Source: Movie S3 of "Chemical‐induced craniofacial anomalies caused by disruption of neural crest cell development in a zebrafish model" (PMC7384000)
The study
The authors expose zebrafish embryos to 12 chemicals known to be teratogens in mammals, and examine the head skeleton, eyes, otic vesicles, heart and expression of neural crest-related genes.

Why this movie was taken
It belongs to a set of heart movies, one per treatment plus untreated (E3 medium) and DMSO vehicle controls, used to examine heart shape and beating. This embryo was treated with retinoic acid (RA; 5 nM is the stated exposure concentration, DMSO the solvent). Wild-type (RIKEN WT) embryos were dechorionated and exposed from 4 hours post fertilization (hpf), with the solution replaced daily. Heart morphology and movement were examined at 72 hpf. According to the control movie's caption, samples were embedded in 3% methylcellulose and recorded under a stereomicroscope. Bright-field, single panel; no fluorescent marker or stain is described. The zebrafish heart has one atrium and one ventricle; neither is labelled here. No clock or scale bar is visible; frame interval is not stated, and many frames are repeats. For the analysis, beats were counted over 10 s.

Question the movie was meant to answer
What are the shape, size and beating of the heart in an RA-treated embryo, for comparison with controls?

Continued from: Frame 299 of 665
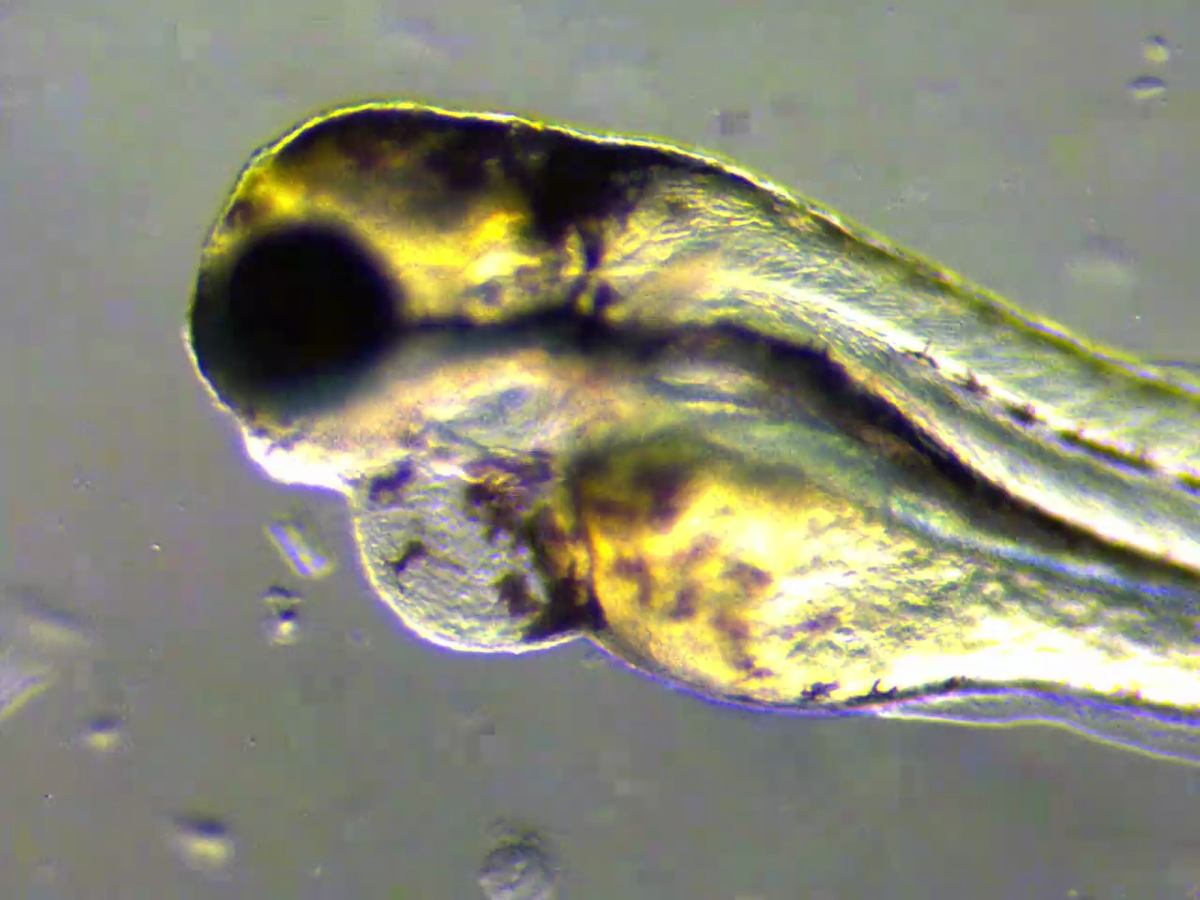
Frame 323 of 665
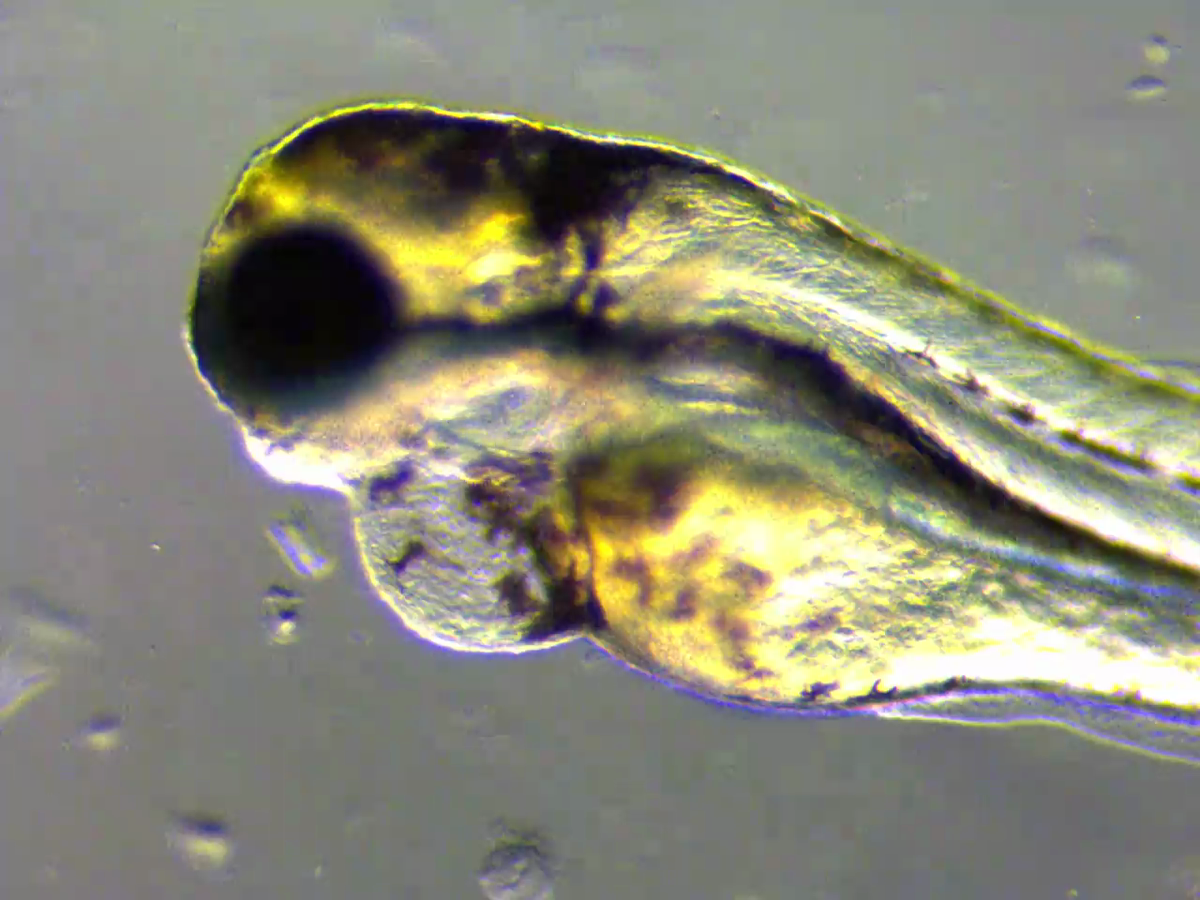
The heart completes one more filling and contraction and returns almost exactly to the narrow, folded shape it started with. The part nearest the yolk stays narrow through frame 309, is full by 311 with its pale lower edge bulging into the sac, and has drawn back up against the roof by 319. The same shapes return with each beat, which suggests that the same patch of myocardium stretches and shortens every time.

This filling comes about 22 frames after the last, again consistent with steady pacing but not proof of its source.

The chamber is clearly full for only about a third of the cycle. Limited filling could explain that, but there is another reading: the front part is lifted and drawn back for exactly this brief time, so its contraction may be what pushes volume into the rear. The long narrow phase would then be the heart's rest.

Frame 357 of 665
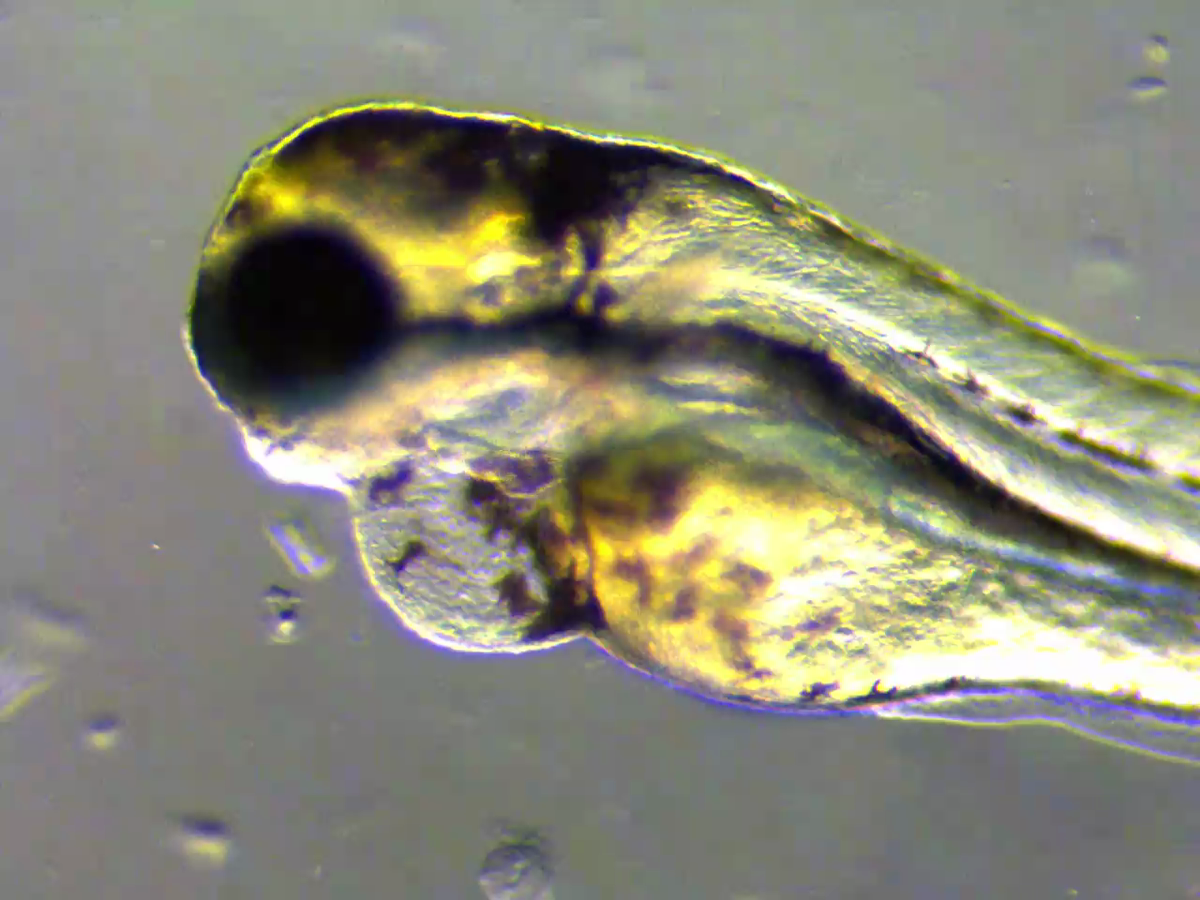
The heart refills, contracts and refills again, so this interval ends with the chamber nearest the yolk in its fuller state. That chamber opens from its narrow, folded shape at about frame 331, draws up against the roof of the sac from 339, stays narrow through about 353, and has its pale lower edge back from 355. The two fillings lie about 24 frames apart, within the spread of earlier beats. This strengthens the case for steady pacing by a working pacemaker, although repeated frames still prevent a true rate.

The chamber again spends longer narrow than full. Slow venous return, a stiff, stretched wall, or a rest between brief strokes of the front part could each produce this, and the movie cannot separate them. The tissue toward the throat lifts back at both fillings and sinks between them, so both ends of the heart move with each beat. The swollen sac keeps its outline throughout.

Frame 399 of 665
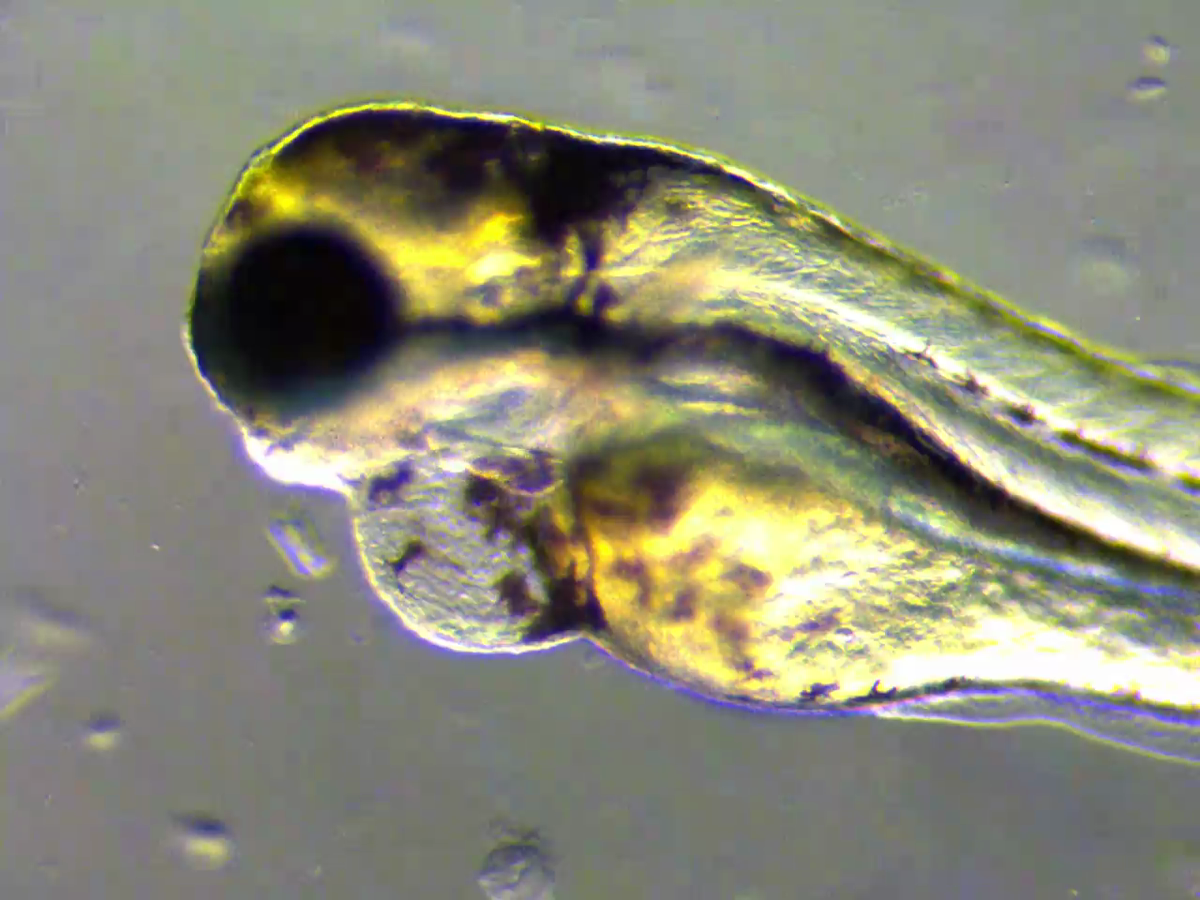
The heart completes two full cycles and starts a third filling. The chamber nearest the yolk, full at frame 357, has folded by 361, fills again at about 375 to 379, draws into a narrow fold beneath the pharynx by about 383, and is full again at 399. The fillings come about 20 and 24 frames apart. This near-constant spacing further favours steady pacing by inflow pacemaker cells, though repeated frames still rule out a true rate.

The chamber stays narrow until about 397, then its pale, rounded lower edge reappears within a few frames. If that timing is real, the wall can stretch readily once filling starts, which makes a uniformly stiff wall less likely than delayed relaxation, late venous inflow or a push from the front part. All remain guesses.

The front part lifts and draws back as each filling begins, within the few frames the movie can resolve, and sinks as the rear empties. The pericardial wall stays still, consistent with surrounding fluid isolating it from these small strokes.

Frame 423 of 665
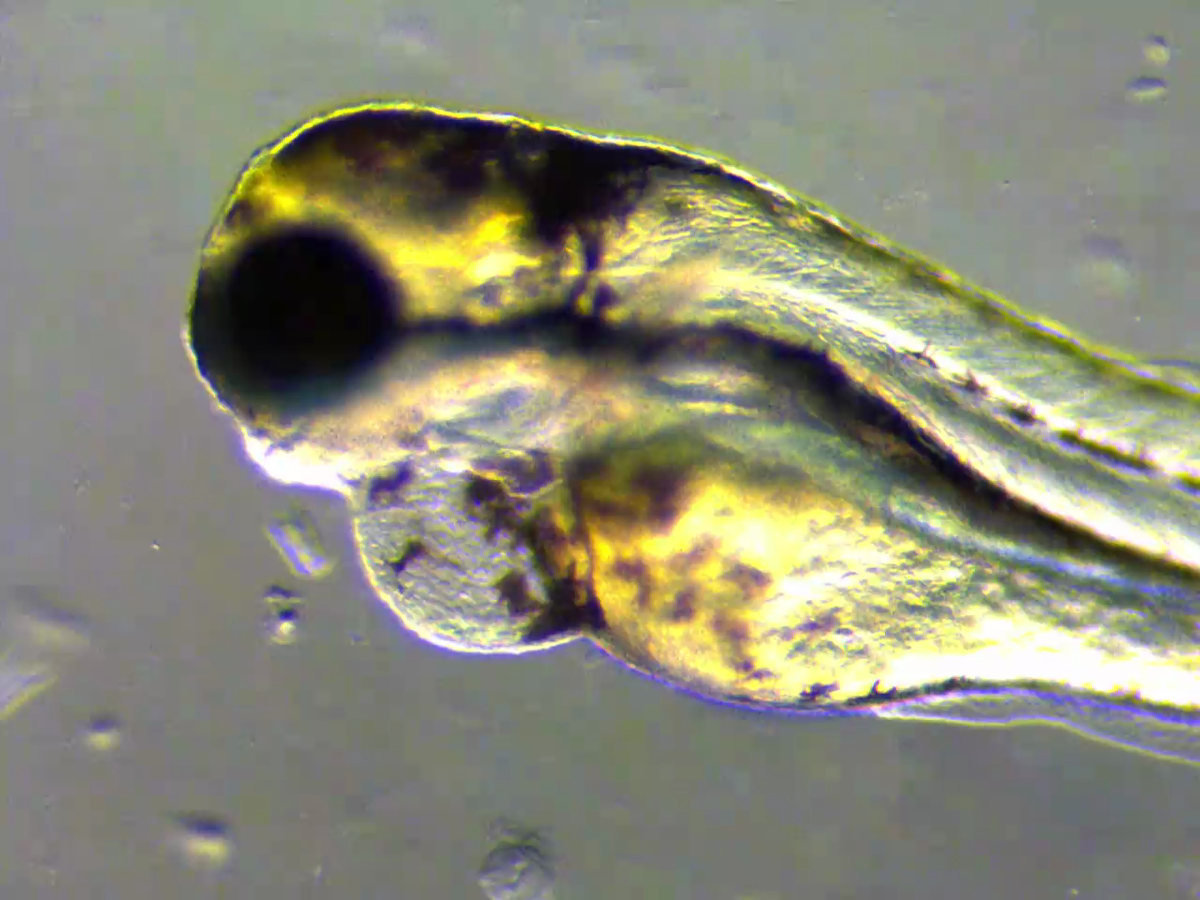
The heart completes one more beat, emptying quickly and refilling late. The chamber nearest the yolk is still full at frame 403, with its pale lower edge hanging into the sac. By 407 it has folded into a narrow strip beneath the pharynx. It begins to open at about 417 and is full by 421, about 18 to 22 frames after the last filling, again consistent with steady pacing.

The abrupt emptying suggests that the myocardial cells shorten nearly together, as electrically coupled cells would. The long narrow phase has a further possible explanation: the wall may stay contracted for much of the cycle. Without following blood or calcium, the movie cannot separate this from late venous return, slow relaxation or simple rest between beats, and repeated frames may stretch any phase.

The tissue toward the throat sinks as this chamber empties and lifts again as it refills, keeping the opposite phase. The swollen sac keeps its outline.

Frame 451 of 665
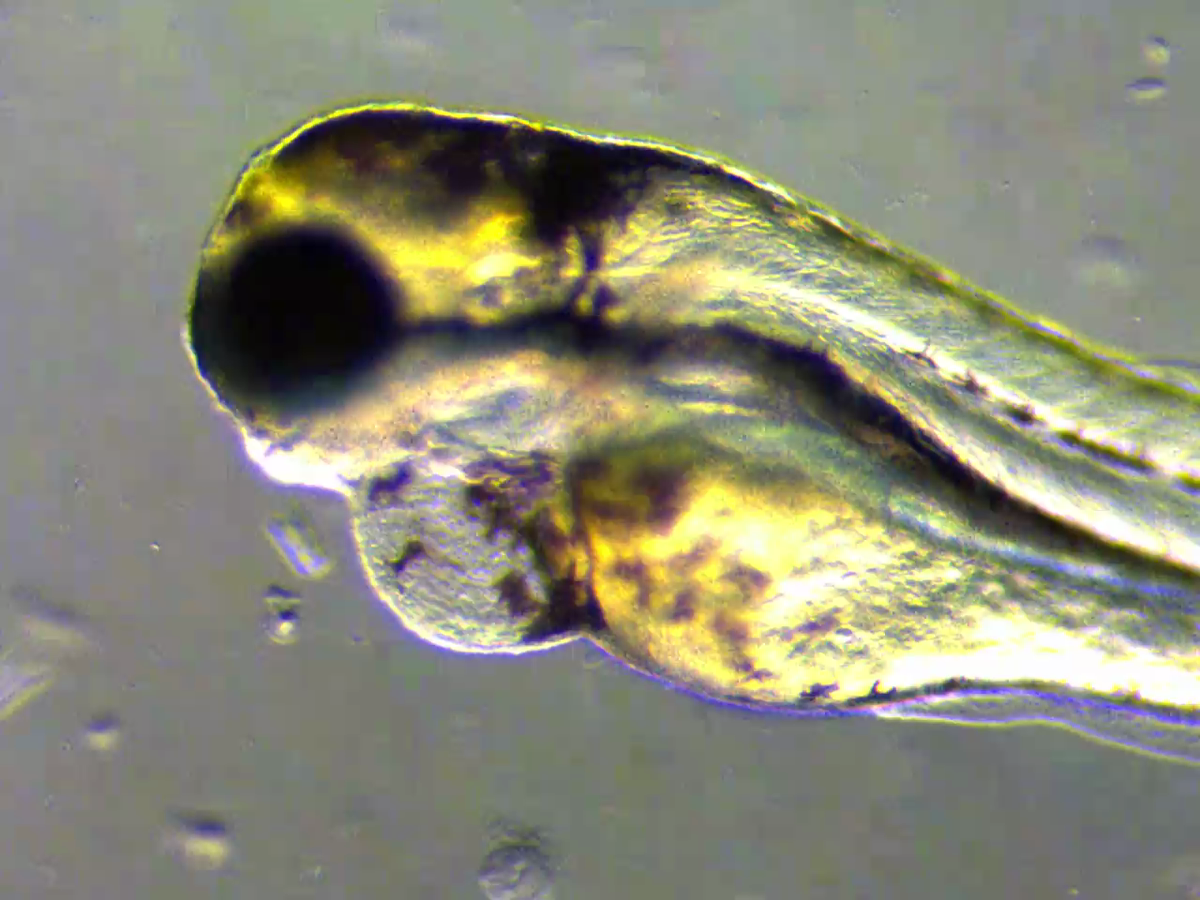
The heart completes one full beat and begins another contraction, so the current frame catches the chamber nearest the yolk recently emptied. That chamber is already folded against the roof of the sac by frame 428, stays narrow through about 439, is full from 441 to 445 with its pale, rounded lower edge back in the cavity, and has drawn up again by 447. The fillings lie about 20 to 24 frames apart, which again fits steady pacing.

Here the chamber holds its volume for about six frames, roughly a quarter to a third of the cycle. That could be a pause of relaxed myocardium waiting for the next pacemaker impulse, or the time during which the front part stays contracted, because the front is lifted and drawn back for the same frames.

The dark reddish content remains when the chamber narrows, so incomplete emptying and overlying pigment both remain possible. The tissue toward the throat sinks forward again as the chamber empties.

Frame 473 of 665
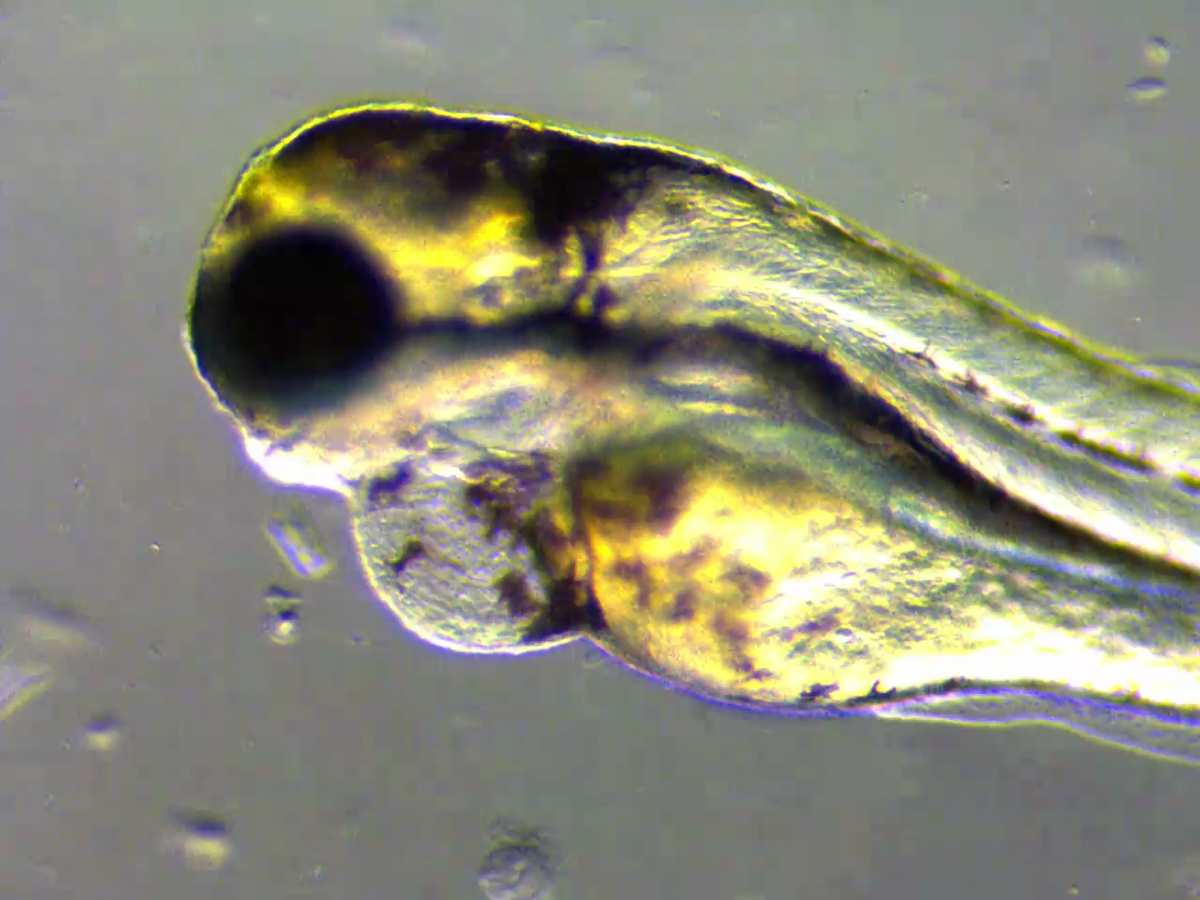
The heart completes one more filling and contraction and returns to the narrow, folded shape it began with. The chamber nearest the yolk stays drawn up beneath the pharynx through frame 458, is opening at about 461 to 463, and is clearly full at 465, when its pale lower edge hangs into the sac. By 469 it has folded again, and it remains narrow at 473. This filling follows the last by about 20 to 24 frames, so steady pacing still fits.

The chamber empties within about three frames, again as expected if coupled myocardial cells are activated almost together. Its clearly full phase looks slightly shorter than in the last beat, but including the opening stage it lasts about as long, so the two beats probably do not differ. The front part lifts as the chamber opens and sinks as it folds, so this beat too involves both ends of the heart.

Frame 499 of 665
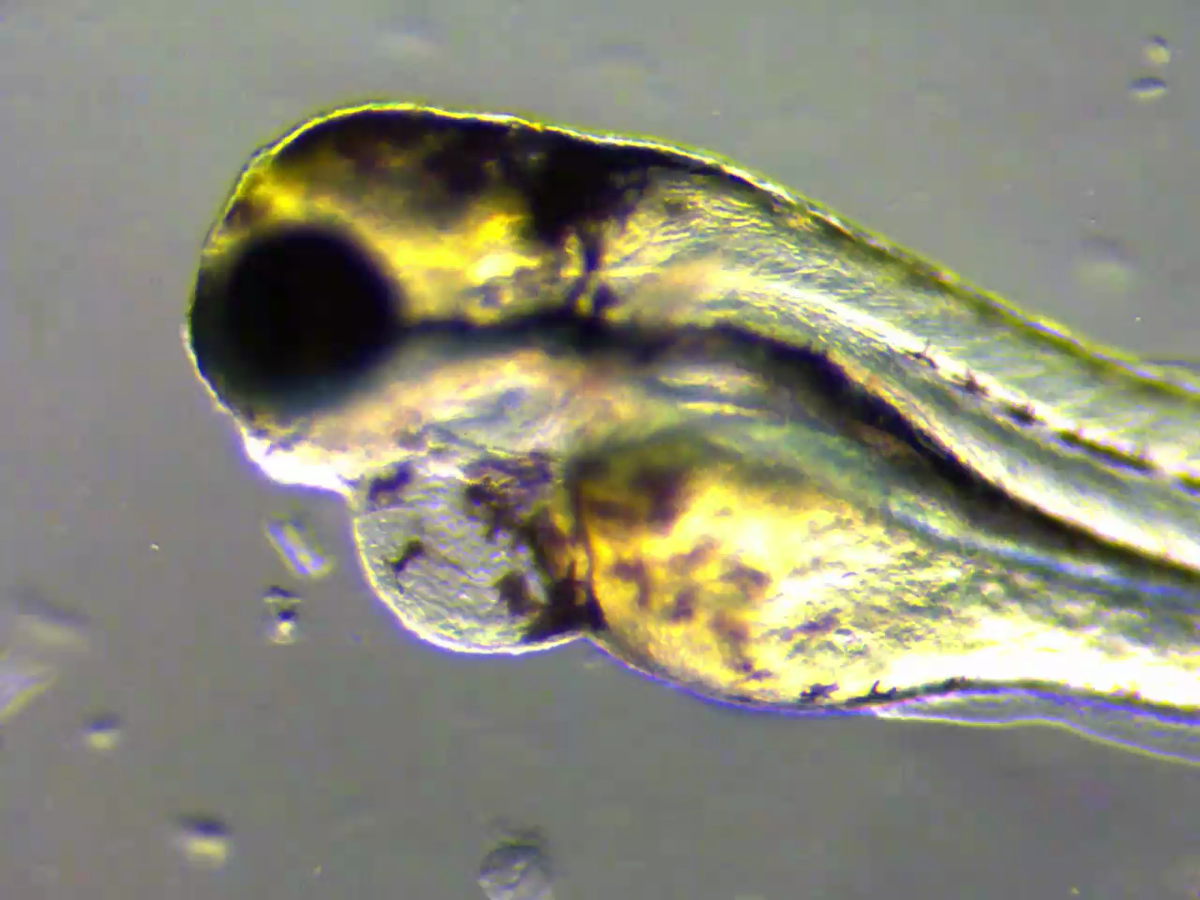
The heart completes one more filling and contraction and ends narrow, much as it began. The chamber nearest the yolk stays folded beneath the pharynx through frame 483, is full at 485 and 487 with its pale, rounded lower edge back in the sac, is emptying at 489 and has drawn up by 491. This filling comes about 20 to 24 frames after the last. The six cycles since frame 357 average close to 22 frames, which is good evidence for one dominant pacemaker, though not for a true rate.

A full phase of about four to six frames fits all three recent beats. The narrow phase still takes up most of each cycle, from prolonged contraction, late venous inflow or rest between beats, which I cannot tell apart. The front part is lifted and drawn back only during the brief full phase, so the two ends of the heart divide the cycle unequally: the rear is full briefly and the front is extended for most of it.

